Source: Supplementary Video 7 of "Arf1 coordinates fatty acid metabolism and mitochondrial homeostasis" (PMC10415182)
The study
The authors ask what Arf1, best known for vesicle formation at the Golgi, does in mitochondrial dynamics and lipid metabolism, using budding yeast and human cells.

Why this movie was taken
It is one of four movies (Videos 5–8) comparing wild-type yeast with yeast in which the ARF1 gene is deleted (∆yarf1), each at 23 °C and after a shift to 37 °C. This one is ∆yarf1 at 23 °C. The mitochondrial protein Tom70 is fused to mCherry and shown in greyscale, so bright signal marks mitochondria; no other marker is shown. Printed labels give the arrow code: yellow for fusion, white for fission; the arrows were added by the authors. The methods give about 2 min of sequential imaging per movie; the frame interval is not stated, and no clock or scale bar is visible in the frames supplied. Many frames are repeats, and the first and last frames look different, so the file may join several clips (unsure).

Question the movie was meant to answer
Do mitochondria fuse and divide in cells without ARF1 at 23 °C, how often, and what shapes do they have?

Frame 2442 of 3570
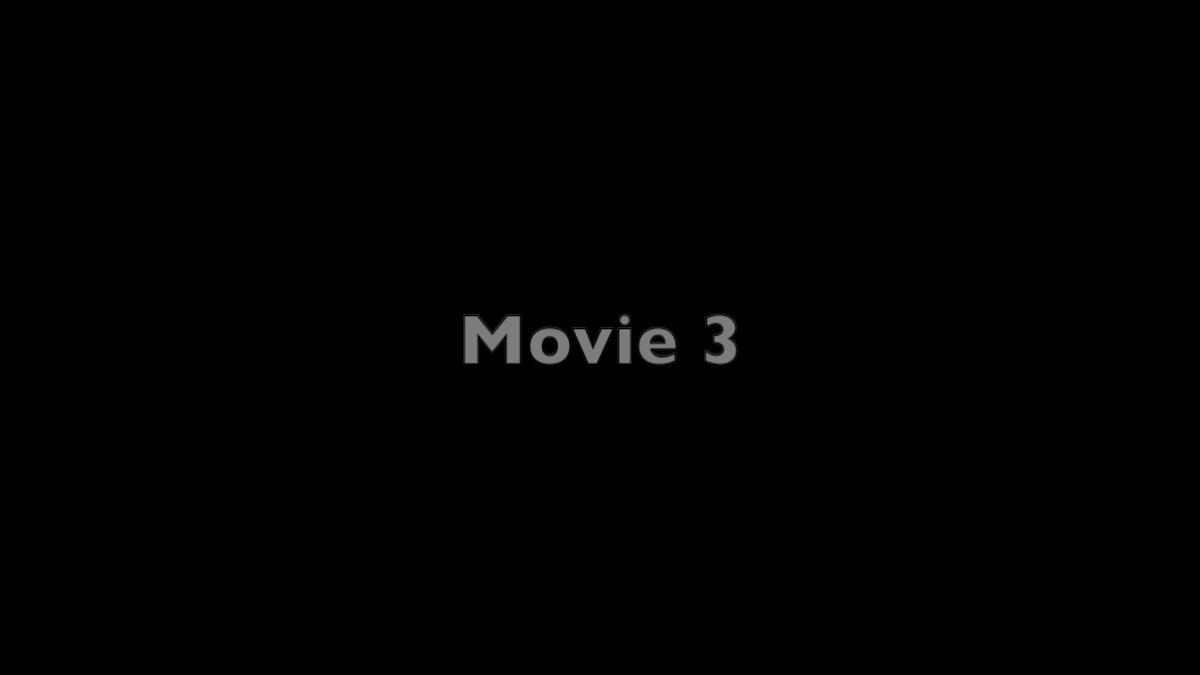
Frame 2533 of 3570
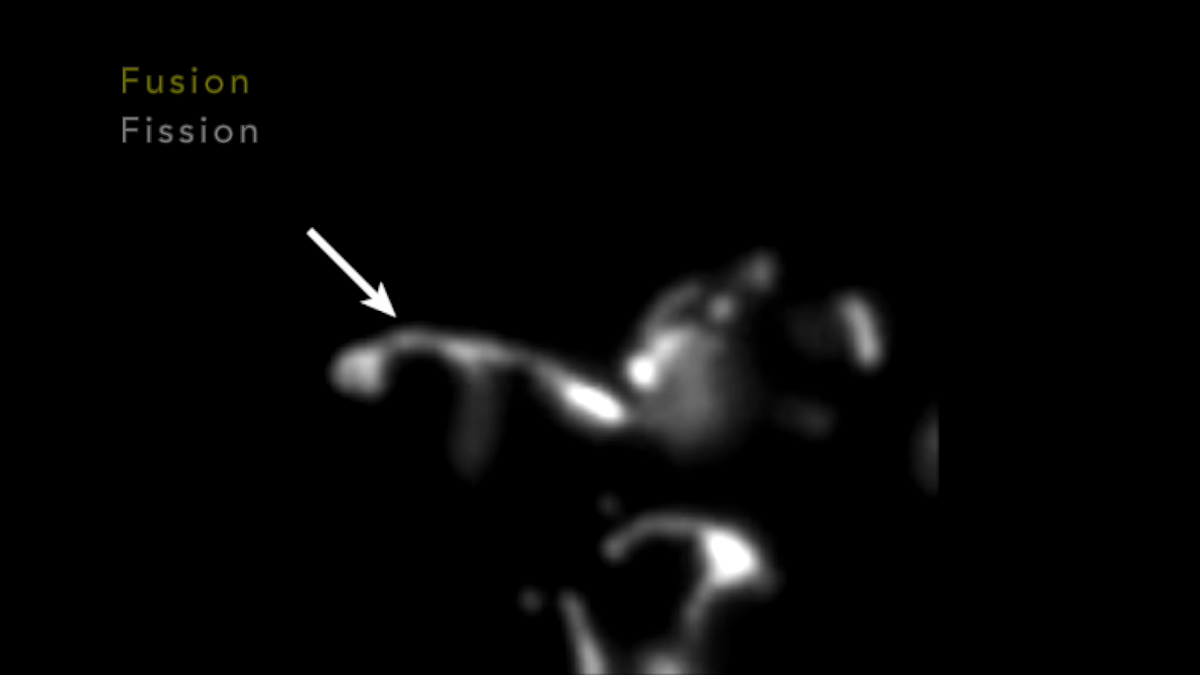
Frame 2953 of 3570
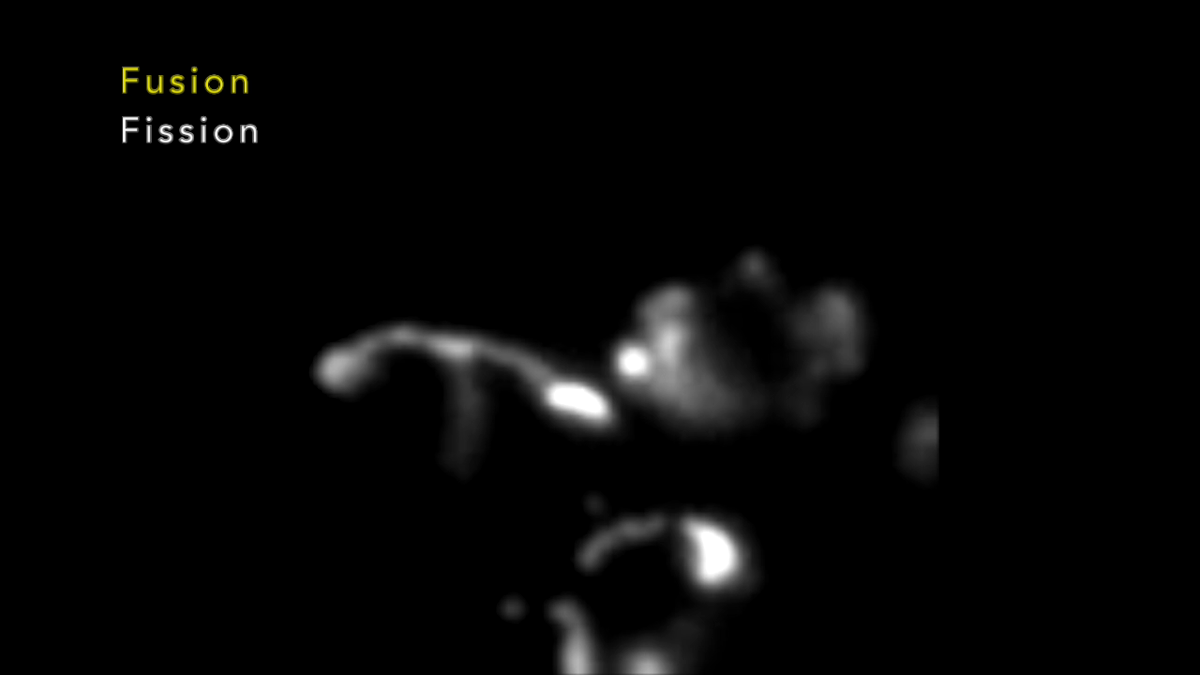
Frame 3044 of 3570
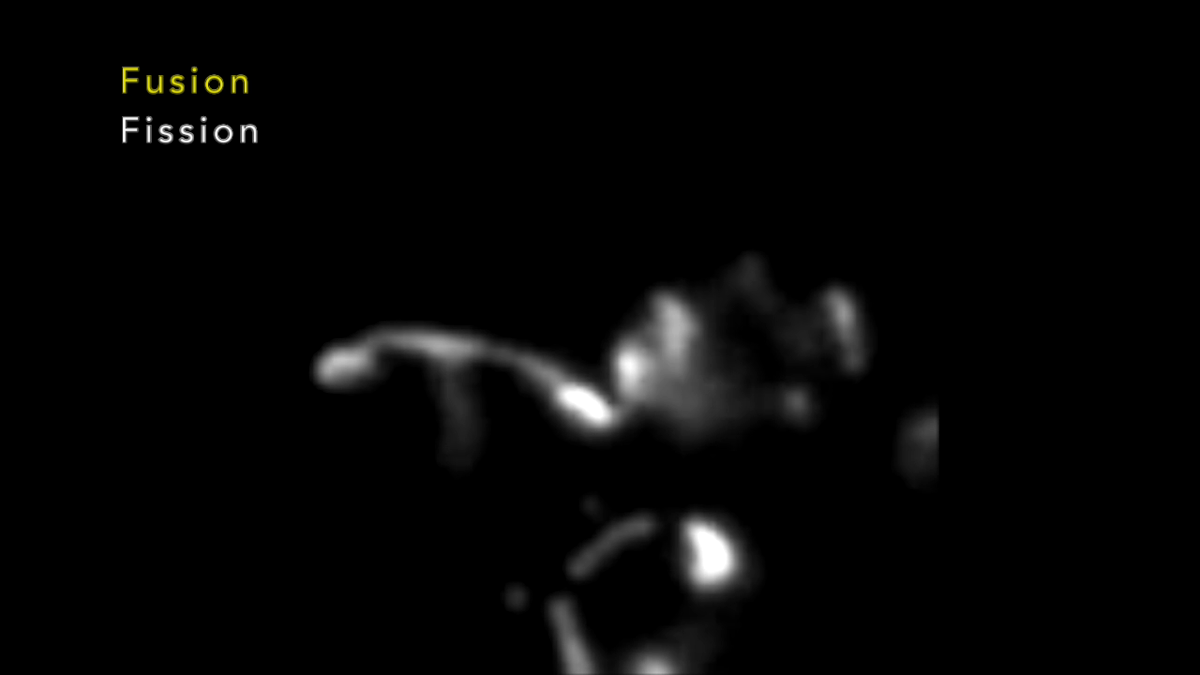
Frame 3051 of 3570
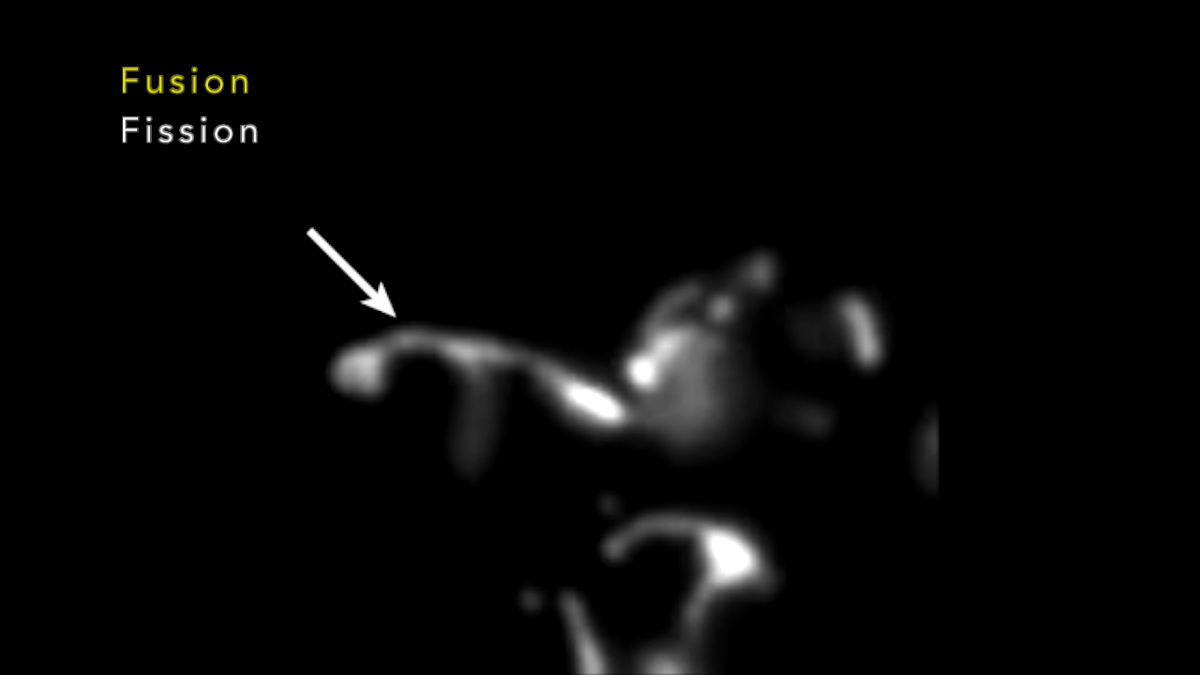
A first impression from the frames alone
Fusion and fission use nearly the same site, in opposite orders in two recordings. Seen: the long tubule is cut and then resealed almost where it broke. In the second recording, peripheral pieces are joined (fusion arrow) and the rod is later cut (fission arrow) on the same short stretch of cortex. One sequence runs fission then fusion, the other fusion then fission, so rejoining of ends that simply stayed close does not explain both. Established: in human cells, fission and fusion machineries have been reported at shared ER contact sites. Inference: yeast mitochondria may have persistent local hot spots, such as ER or cortical contacts, that support both reactions and do not need Arf1. This goes beyond the single-site cycle in the notes, but two cases chosen by the authors could be coincidence.

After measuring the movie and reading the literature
Yeast mitochondria split and rejoin near one spot
In one of three clips of yeast lacking Arf1, a mitochondrial tube appears to break and reseal at the same place, but the second example offered as a match is no closer than chance and similar pairs occur with Arf1 present, so the movie does not show a special break-and-join spot.

The claim pairs two recordings of ARF1-deleted yeast: in one a mitochondrial tubule is cut and resealed at nearly one place, in the other pieces join and are later cut. From the opposite orders the reader inferred lasting local sites for both reactions.

The tests that would show such sites cannot be run here: there is no ER, ERMES, Dnm1 or Fzo1 marker, no three-dimensional or content-exchange imaging, and no unselected cells. The one test that could be run, against random positions in the second clip, went against the claim. Measured from the globular body, fusion lies near 104 pixels and the later cut near 81; chance gives as close a pair 62% of the time. That cut is also shallow and partly refills.

Each clip is played twice with the same images, so the two orders are real. In the third clip the neck beside the knob fades to 11-31% of its flanks, stays dark within about 5 pixels of one position, and refills at frame 2725. The gap is little wider than the tubule and the ends never part, so closing where it opened is forced by geometry. A neck that never broke remains possible. Against that, the gap is steady for about 16 images and knob signal falls while rod signal rises after closing, although the rod box also rose earlier, so this is ambiguous.

Thus 1 of 3 clips in this movie has a same-place pair. Across the 7 clips I scored in three movies it is 3, with 3 far apart and 1 at chance. The same-place cases include wild type at 23 °C (tips about 18 pixels apart) and deleted cells at 37 °C (about 6 pixels). Far-apart cases include clip 1 here (about 150 pixels) and two wild-type clips judged by eye. Three of seven is not rare, but all clips were chosen by the authors, and Video 6 and Video 3 were only viewed.

The paper counts events per cell (Fig. 2e) and reports only mild effects of the deletion; I found no analysis of spacing or order. The nearest paper opened shows shared fission and fusion nodes at ER contacts in human cells; paired events in both orders are quantified in HeLa and mouse cells, and ERMES marks most yeast divisions.

Seen: one local open-and-close event in this clip set, and its position. Untested: membrane division, any persistent site, any role of Arf1. The best account is ordinary local fission and re-fusion, or an undetected thin neck, with the second clip a coincidence.

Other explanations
(a) Persistent sites (ER, ERMES or cortical contacts) supporting both reactions without Arf1: about 10%. For: 3 of 7 scored clips have a same-place pair; both machineries share ER nodes in human cells (PMC9725753); ERMES marks most yeast division events (PMC3654481). Against: clip 2 at chance, 3 of 7 far apart, apposed ends in clip 3, no contact marker. The test needed (markers plus randomised positions in unselected cells) cannot be run.
(b) No true fission anywhere: necks leaving focus or thinning below detection, about 15% as the whole account; more likely for clip 2's break, and open for clip 3. For: residual neck signal; knob changes shape during the gap; clip 2 rod blurs; the wild-type gap is shallow too (36/107). Against: clip 3 tubule ends look sharp; Video 8 blob visibly joins and leaves a thin bridge.
(c) Authors' selection and annotation enrich for clear pairs; a yellow fusion arrow in clip 1 points where the tubule opens. Contributes to any of the above.
(d) Effect of losing Arf1: unlikely; one same-place pair is in wild type (1 of 3 clips of Video 5), and the paper finds dynamics only mildly affected. Frequencies with and without Arf1 cannot be compared from so few clips.

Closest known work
Nearest: PMC9725753 (opened, passages): human cells; cycles of fission and fusion occur at the same ER-defined nodes with both machineries, citing Abrisch et al. 2020. Same idea; differs in organism and in having markers. Abrisch itself was not available under the id tried.
PMC3359327 (opened, passages): HeLa and MEF; fusion-then-fission (0.24 in HeLa) and fission-then-fusion (0.41) pairs. Same two orders; site position not tested in the passages read.
PMC3654481 (opened, passages): yeast; most division events associate with ERMES; tips part within 15-60 s in wild type, mostly not within the recording without Gem1. Same organism; re-fusion at the site not addressed in the passages read.
PMC12215465 (abstract opening only): stable Dnm1-dependent constrictions in respiring yeast; a lead for the unbroken-neck rival.
Left as new: only that single same-place open-and-close instances can be seen in yeast with and without Arf1; no mechanism.

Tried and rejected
Replay artefact as the cause of opposite orders: rejected, both passes are the same images. Minima after closing as a shifted second neck: not used, the traced path wanders when no gap exists. Straight-line trace of the Video 8 bridge failed (near zero where a bridge is visible), so that event rests on viewing. Focus index for clip 2 was uninformative and box sums for clip 3 were ambiguous. Pixel size unknown; distances are display pixels.

